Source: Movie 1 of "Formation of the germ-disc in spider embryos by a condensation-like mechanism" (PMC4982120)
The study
The author examines early embryos of the common house spider Parasteatoda tepidariorum, using live imaging, stains for cell outlines and injected inhibitors, to ask how the germ-disc (the disc of embryonic cells from which the spider embryo develops) is established.

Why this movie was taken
It is part of the basic description of development. One embryo is seen from the side, with the edge of a neighbour at the left; no treatment is described for it. It was placed in a cuvette of Voltalef H10S oil and filmed via a 45-degree mirror at room temperature. The image is greyscale bright field, without a fluorescent marker. In early embryos, nuclei with attached perinuclear cytoplasm are visible in bright field, among large yolk globules. A label at the top left gives the embryonic stage; the movie runs from late stage 1 to stage 9. Frame interval, total duration and scale are not stated.

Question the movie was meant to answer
What changes can be seen in the embryo from the side during this period, where, and at which stages?

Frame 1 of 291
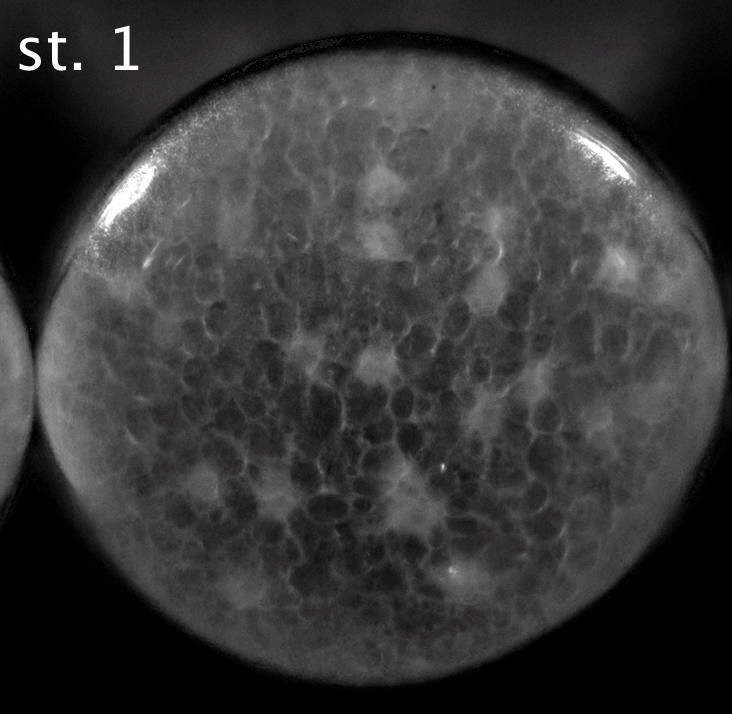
The embryo is a single large, yolk-packed egg in which a small amount of living cytoplasm must organise itself into a body. In this species, other work shows that the first nuclei divide deep in the yolk and move outward, each carrying an island of cytoplasm, and that cell membranes partition the egg early. The resulting blastoderm later becomes regionally different: small embryonic cells gather in a germ-disc on one side, while the rest of the surface stays yolk-rich and thinly covered. The disc then produces the cumulus, a migrating cell group that helps set the dorsoventral axis, and finally the segmented germ band. This untreated embryo should show where and when that asymmetry arises, and whether cells move together to create it.

At late stage 1, nuclei with their perinuclear cytoplasm are arriving at or just beneath the surface. They appear as more than a dozen pale, fuzzy, often star-shaped patches, whose arms probably extend between the rounded yolk globules. A few lie in close pairs, possibly sisters from a recent division. They are spread over both halves of the visible side with wide yolk-filled gaps and no dense cluster, so no germ-disc is evident yet. Cell boundaries cannot be judged without a membrane marker.

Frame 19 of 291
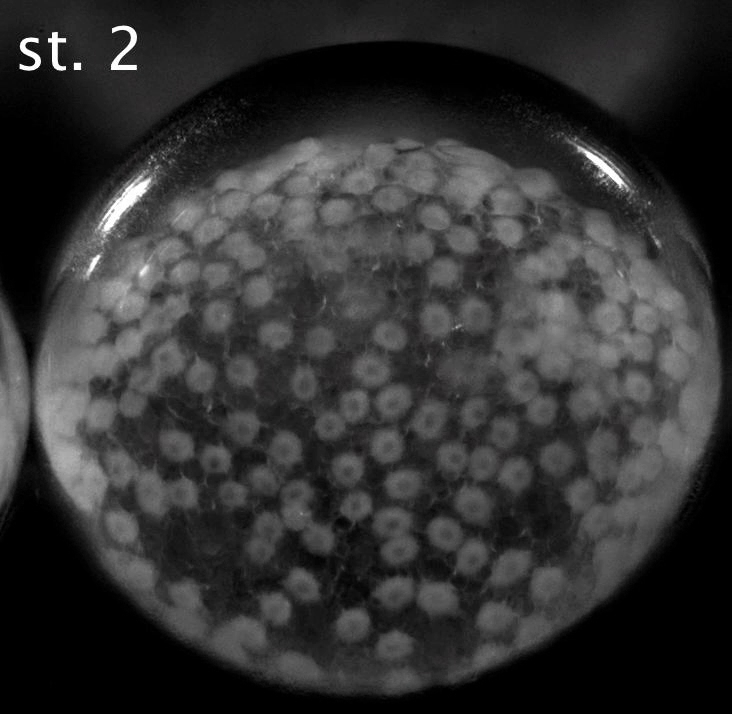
The embryo is building its early blastoderm by two linked processes: nuclei multiply at the surface, and the egg content draws away from its envelope. The units on the visible side rise from fewer than twenty to roughly 130, about three doublings. In the first round the star-shaped islands appear in pairs and then become compact, round units with a darker centre, probably the nucleus in its cytoplasm. In the second, many blur and stretch before sharpening again, consistent with mitosis. In the third, hazy groups lie among sharp neighbours, so divisions are losing synchrony.

As the second round ends, the embryo's upper surface pulls inward and a fluid-filled perivitelline space opens there, widening afterwards. The yolk mass has probably contracted and expelled fluid, with cortical actomyosin a plausible driver, though settling of the dense yolk could explain why the gap sits at the top.

From about the same time, cells crowd in a patch on one upper flank. Much of the remaining crowding near the margins is surface curvature, so no germ-disc is established yet.

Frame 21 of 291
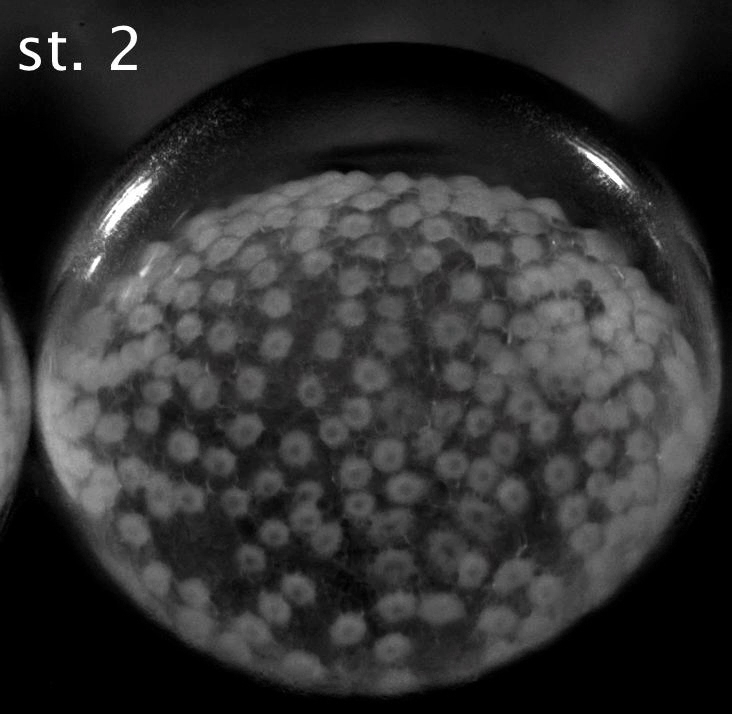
The egg content keeps contracting away from its envelope while the last hazy cell groups finish resolving. The upper surface drops further and the perivitelline space above it widens. Units near the top move down with the surface, and those on the flank with the crowded patch sink almost as far, while those on the lower opposite side barely shift. The embryo is probably carrying its cells along as it shrinks or settles with a slight tilt, rather than each cell migrating. The top edge stays scalloped, each unit bulging separately, which fits individual cells bounded by membrane, though bright field cannot prove it.

The blurred band near the top has become several discrete, rounded units, probably daughters of a late division, although cells rising from below could look similar. Meanwhile a few units in the lower central region turn larger and hazier, perhaps entering mitosis, which supports asynchrony.

The crowded flank patch has also sharpened into tightly packed small cells. It could reflect local division or compaction; since cells remain scattered everywhere else, it cannot yet be called a germ-disc.

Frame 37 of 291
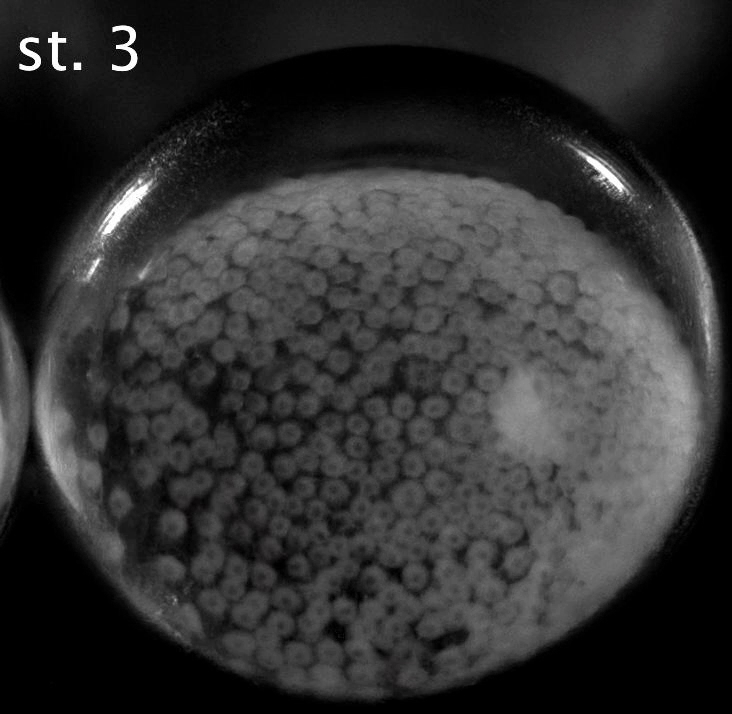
The embryo is breaking its symmetry: its cells draw together toward the flank with the crowded patch, the first clear sign of a germ-disc assembling. Cells on the opposite margin leave that edge, opening a dark, yolk-rich strip with only a few isolated cells, probably the thinly covered extraembryonic side. Meanwhile the far flank merges into a nearly continuous pale sheet.

Division also contributes, since cells become smaller and far more numerous, but proliferation alone would not empty one margin. Cells near the emptying margin travel steadily toward the patch while those on the patch flank shift slightly the opposite way, so they converge; rolling of the whole embryo could add to the shift but would not bring the two sides together.

The earlier crowded patch closes its yolk gap and condenses by stage 3 into a compact, opaque spot that shifts down the flank. It probably marks cells piling up beneath the surface, as known at the disc's primary thickening, where a small cell cluster ingresses in this species (PMC5574703); bright field cannot show the depth.

The upper surface hardly sinks further and its scalloped edge smooths as cells pack closer, so the earlier overall contraction has largely stopped.

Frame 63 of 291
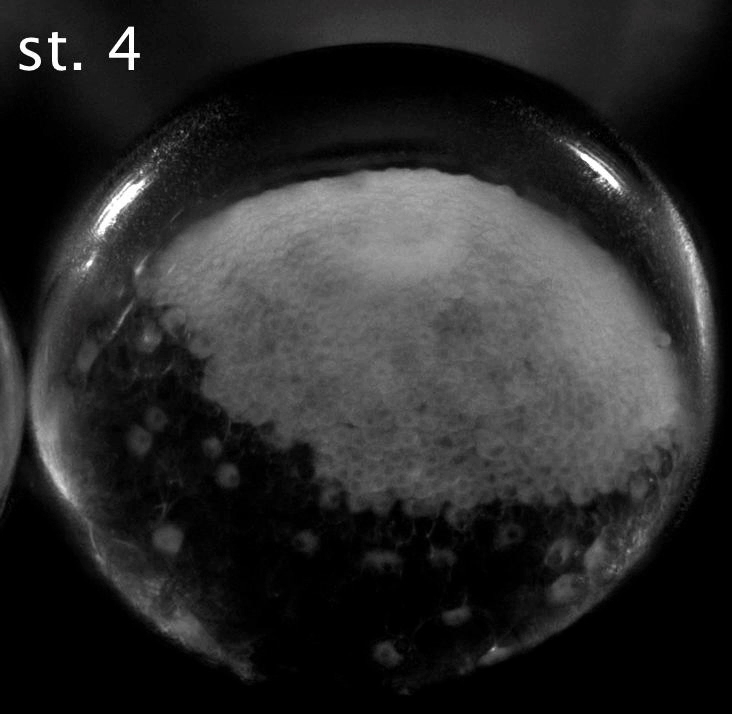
The germ-disc now becomes a closed, sharply bounded sheet. Its cells keep converging: those near the emptied margin advance while those beyond the opaque spot move toward them, so the tissue between truly compacts. Rounded cells with yolk gaps become small and tightly packed, and the last gaps close late in stage 3. Division and adhesion may contribute, but dye-labelled disc cells of this species are known to extrude their yolk as the disc forms, so the gaps probably close largely because yolk leaves the cells and their cytoplasm packs together.

From early in the interval the lower half also rises slowly, and by late stage 3 the whole disc swings upward, fastest around the change to stage 4. Spot and lower rim rise together, nearly keeping their spacing, which suggests the embryo rotates inside its envelope, probably because the yolk-poor disc is lighter. Much of the yolk exposed below is therefore rotated into view.

The spot lies well inside the disc, as expected for the primary thickening, and broadens. Outside, a few isolated cells remain, with fine strands between them that may be stretched extraembryonic cytoplasm around yolk globules.

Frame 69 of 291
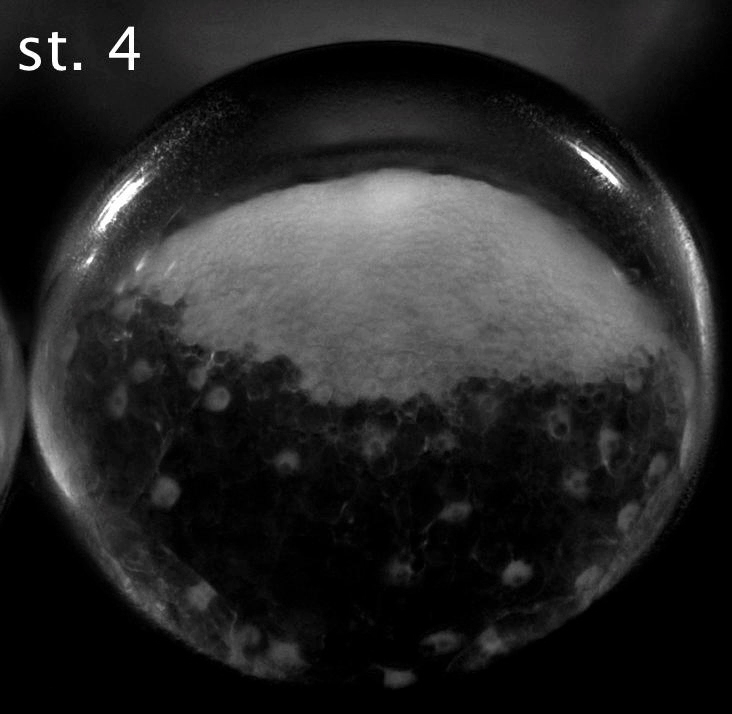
The embryo keeps rolling inside its envelope until the germ-disc sits as a nearly level cap, with the opaque spot near its apex. Disc rim and isolated yolk-side cells rise together and largely keep their spacing, while further cells come into view from below. This coherent shift supports rotation over rim cells crawling upward. The right side climbs further than the left and the tilted rim levels, as expected if the disc is the lighter pole, although buoyancy is untested here. The climb slows slightly toward the end. The spot nears the rim in projection, but foreshortening could account for this, so further disc contraction is uncertain.

The disc's rounded cells give way to a finer, smoother sheet, probably through continued compaction and flattening of their outer faces, with the oblique view contributing. Outside, the widely spaced cells remain rounded, star-shaped or tailed, some ringing a dark vesicle or nucleus, consistent with yolk-associated extraembryonic cells. No cumulus has left the spot.

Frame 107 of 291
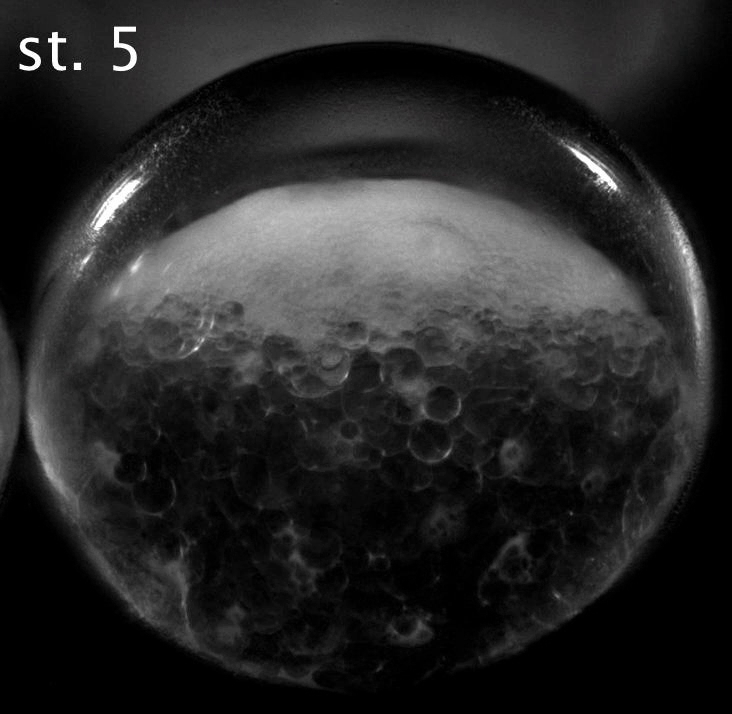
The cumulus is now leaving the disc centre and heading toward the rim facing us, an early step toward dorsoventral patterning. Through late stage 4 the embryo rolls on at about half its earlier speed, lifting and levelling the rim, and nearly stops as stage 5 begins. In stage 5 the rim nearly stalls while the opaque spot descends from the apex, so rolling alone cannot explain its approach to the rim. It moves fastest in early stage 5, then slows and drifts sideways.

In this species, cumulus mesenchymal cells are known to migrate beneath the epithelium (PMC5574703), carrying Dpp signalling. The spot's broadening and the curved fold beside it probably reflect this deep group bending the overlying sheet; signalling itself is not visible.

The disc's sharp border meanwhile becomes a graded belt of thin tissue over bulging, probably yolk-filled spheres. Many rounded yolk-side cells become fainter or irregularly branched, consistent with flattening and spreading into extraembryonic cover, although sinking into the yolk could also dim them.

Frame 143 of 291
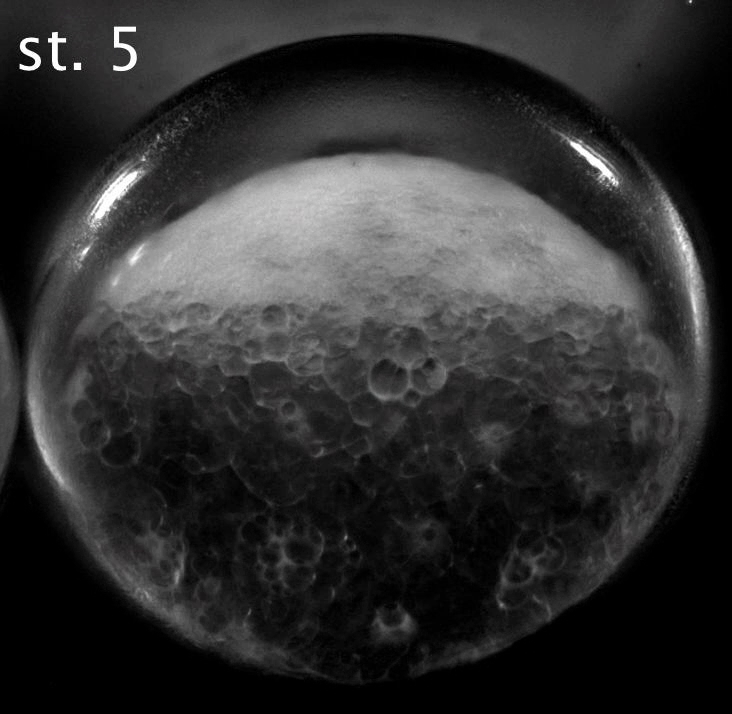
The cumulus completes much of its approach to the disc rim, and the sheet behind it begins to look thinner, possibly foreshadowing the opening of the dorsal field. The opaque spot slides obliquely sideways and down to the rim, becoming broad and hard to delimit. Yolk spheres just below the rim shift the opposite way, while cells lower down barely move, so rigid rolling cannot explain its path.

Darker, mottled patches appear in the spot's wake and later reach the apex. Cells there are probably flattening or spreading, letting yolk show through. In this species, cumulus signalling is known to specify dorsal, extraembryonic fate, but fate is not visible here.

The disc also domes higher, late in the interval more clearly, perhaps from residual rolling or changing sheet tension. Below it, pale tissue drapes the yolk spheres more continuously. Some deeper yolk-side cells become surrounded by clustered vesicles, consistent with cytoplasm spreading around yolk globules or taking them up.

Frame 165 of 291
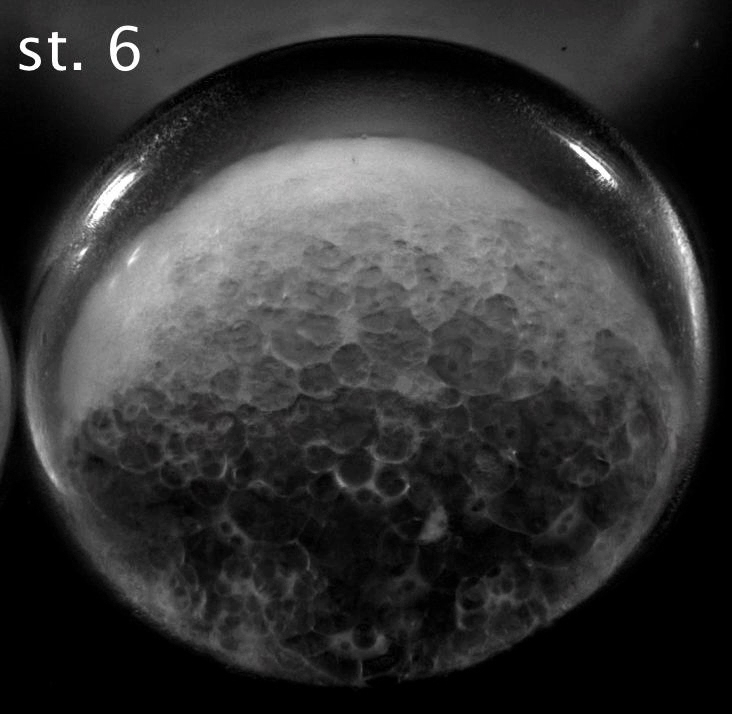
The germ-disc is losing its radial symmetry as the dorsal field opens on the side the cumulus approached. Dark mottling in the former wake spreads through early stage 6, then merges into a broad window where large yolk spheres show through, while apex and left flank stay opaque. Patches of tissue on the two sides of this window move apart until their distance roughly doubles, so the thinned region really stretches. Cells there probably flatten and spread into extraembryonic cover, and some may be drawn into the flanks; individual cells cannot be followed well enough to separate these. In this species, arrival of the cumulus at the rim is known to induce this opening (PMC5574703), through Dpp signalling; the cumulus itself is no longer distinguishable here.

Meanwhile the rim descends, faster later, most clearly on the left flank, and yolk spheres down to mid-embryo sink with it by a similar distance. The embryo has therefore probably begun to roll the opposite way to its earlier righting. The lowest yolk-side cells move much less and the apex rises slightly, so the disc is probably also spreading over the yolk. The open disc is probably beginning its conversion into a germ band, though no segments are visible.

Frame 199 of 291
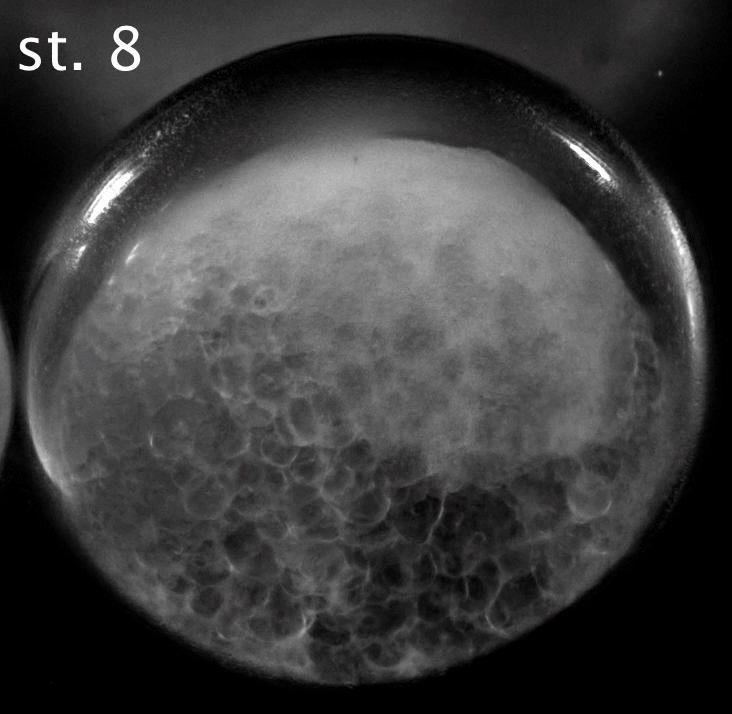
The open disc is becoming a compact germ band while the embryo rolls, so tissue first clears from the side facing us and a pale sheet then comes back across it. Through late stage 6 and stage 7 yolk globules in the middle of the near side travel downward by about a fifth of the embryo's height, largely together, so bulk turning carries much of this change. The dorsal field still widens: the opaque left flank gives way to visible yolk spheres, the apex stays opaque, and the old border with the darker yolk fades into a continuous network of outlines. Dorsal cells have probably flattened into extraembryonic cover while embryonic cells gathered on the far side; convergent extension is known to form the band at this stage (PMC9574639).

Late in stage 7 the pale sheet begins to descend, and the right side moves faster than the left. Early in stage 8 lobe and yolk seem to drop together in one abrupt step, a sudden turn or a gap in recording, leaving much of the right half under a broad lobe with a distinct lower edge. Turning about a tilted axis would explain most of this, but germ-band elongation may contribute. The lobe's dark mottling is probably yolk beneath a thin sheet. In this species the disc centre becomes posterior (PMC5574703), yet neither segments nor which end of the band we see can be identified.

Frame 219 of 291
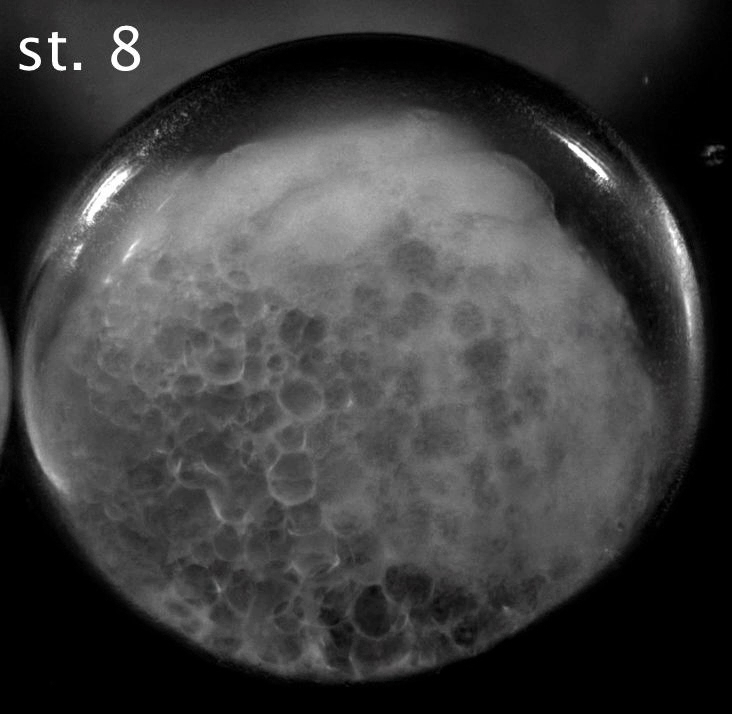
The embryo keeps turning as a whole within its envelope, while the tissue at its top thickens and folds. The pale lobe's lower edge descends, faster early in the interval than later. The dark patches inside the lobe and a vesicle-filled yolk cell beside it move down with that edge, so most of the advance is probably bulk rotation. The right side at first moves two or more times as fast as the left, then both sink at the same slow pace, as expected if the turning axis is tilted and the turn is ending. Still, the edge gains slightly on a strand just below it, so some spreading over the yolk is possible. The patches keep their identity under a hazy covering, as expected for yolk globules beneath a thin epithelium.

At the apex, the smooth opaque tissue develops curved furrows, and its outline becomes stepped, with a distinct bulge on one shoulder by the end. Embryonic cells there are probably compacting into a thick germ band. In this species segments become visible around this stage, but these folds could also mark an end of the band, and I cannot tell head from tail.

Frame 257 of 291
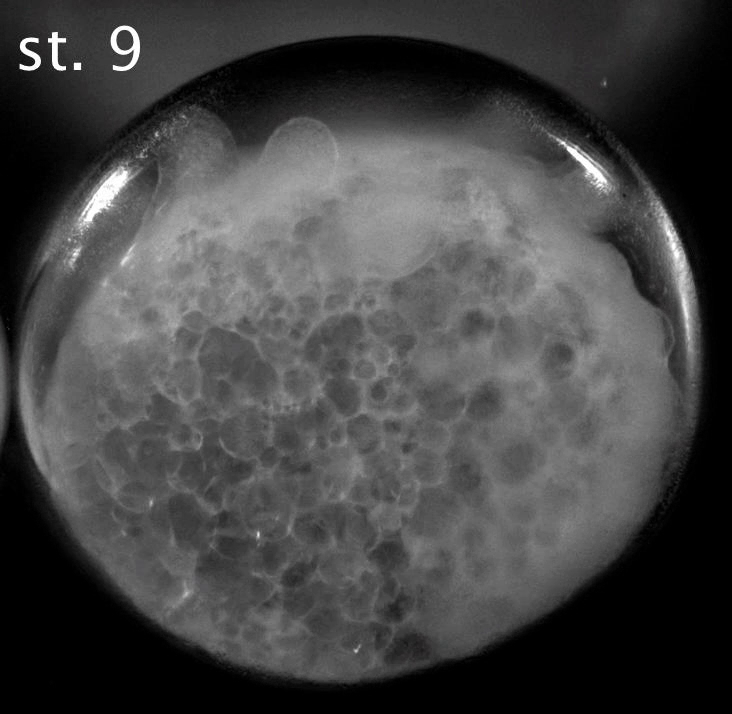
The germ band is now becoming segmented and sending out rounded outgrowths, probably limb buds. Late in stage 8 the stepped upper outline breaks into separate swellings. On the upper left shoulder a low bulge is joined by a second, and by early stage 9 they stand out as two domes with a deep cleft between them and translucent rims. Each dome is probably an epithelial outpocketing, with mesoderm inside expected but not visible. In this species, prosomal limb buds are known to form around stage 9. The fold that a curved furrow had outlined near the apex stays recognisable throughout and rounds into a smooth-edged lobe over the yolk, and the right flank becomes scalloped. This makes segment or limb primordia a likelier reading of the earlier furrows than an end of the band.

Meanwhile yolk globules across the near side shift sideways with the pale tissue, mostly before stage 9, suggesting further whole-embryo turning. Turning could bring some bulges into profile, but the deepening cleft supports real outgrowth. The yolk-rich side facing us remains open, probably the dorsal, extraembryonic surface. Head and tail remain uncertain.

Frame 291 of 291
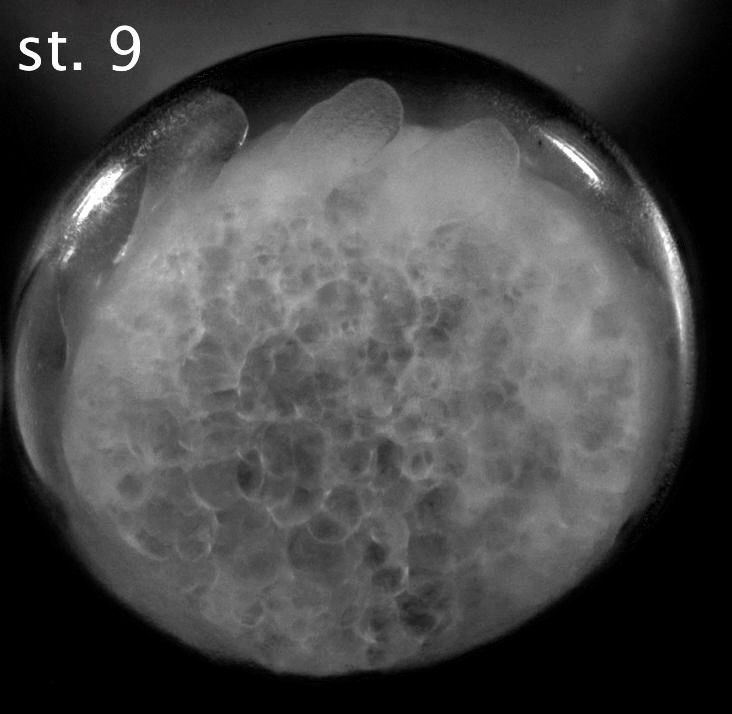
The limb buds now lengthen into a row of blunt, finger-like appendages. The two domes on the upper left stretch and lean toward the apex, the second growing steadily from a low knob into an oval lobe with a thin, translucent rim. The smooth lobe that lay over the yolk keeps its rounded edge while moving to the upper profile, where it stands out late as a third, similarly spaced outgrowth. This identifies it as probably another limb bud in the series. Such growth is expected from proliferation in the epithelium and underlying mesoderm, although cell division is not visible here.

Slow turning probably contributes, because all three tips shift the same way and the scalloped right flank disappears from the outline. Their changing shapes still indicate real growth. Yolk globules repeatedly change shape and neighbours, so the yolk is also being internally rearranged, perhaps by movements of the surrounding tissue. Paler tissue narrows the yolk window from the flanks, through spreading or further turning. Head and tail remain uncertain.

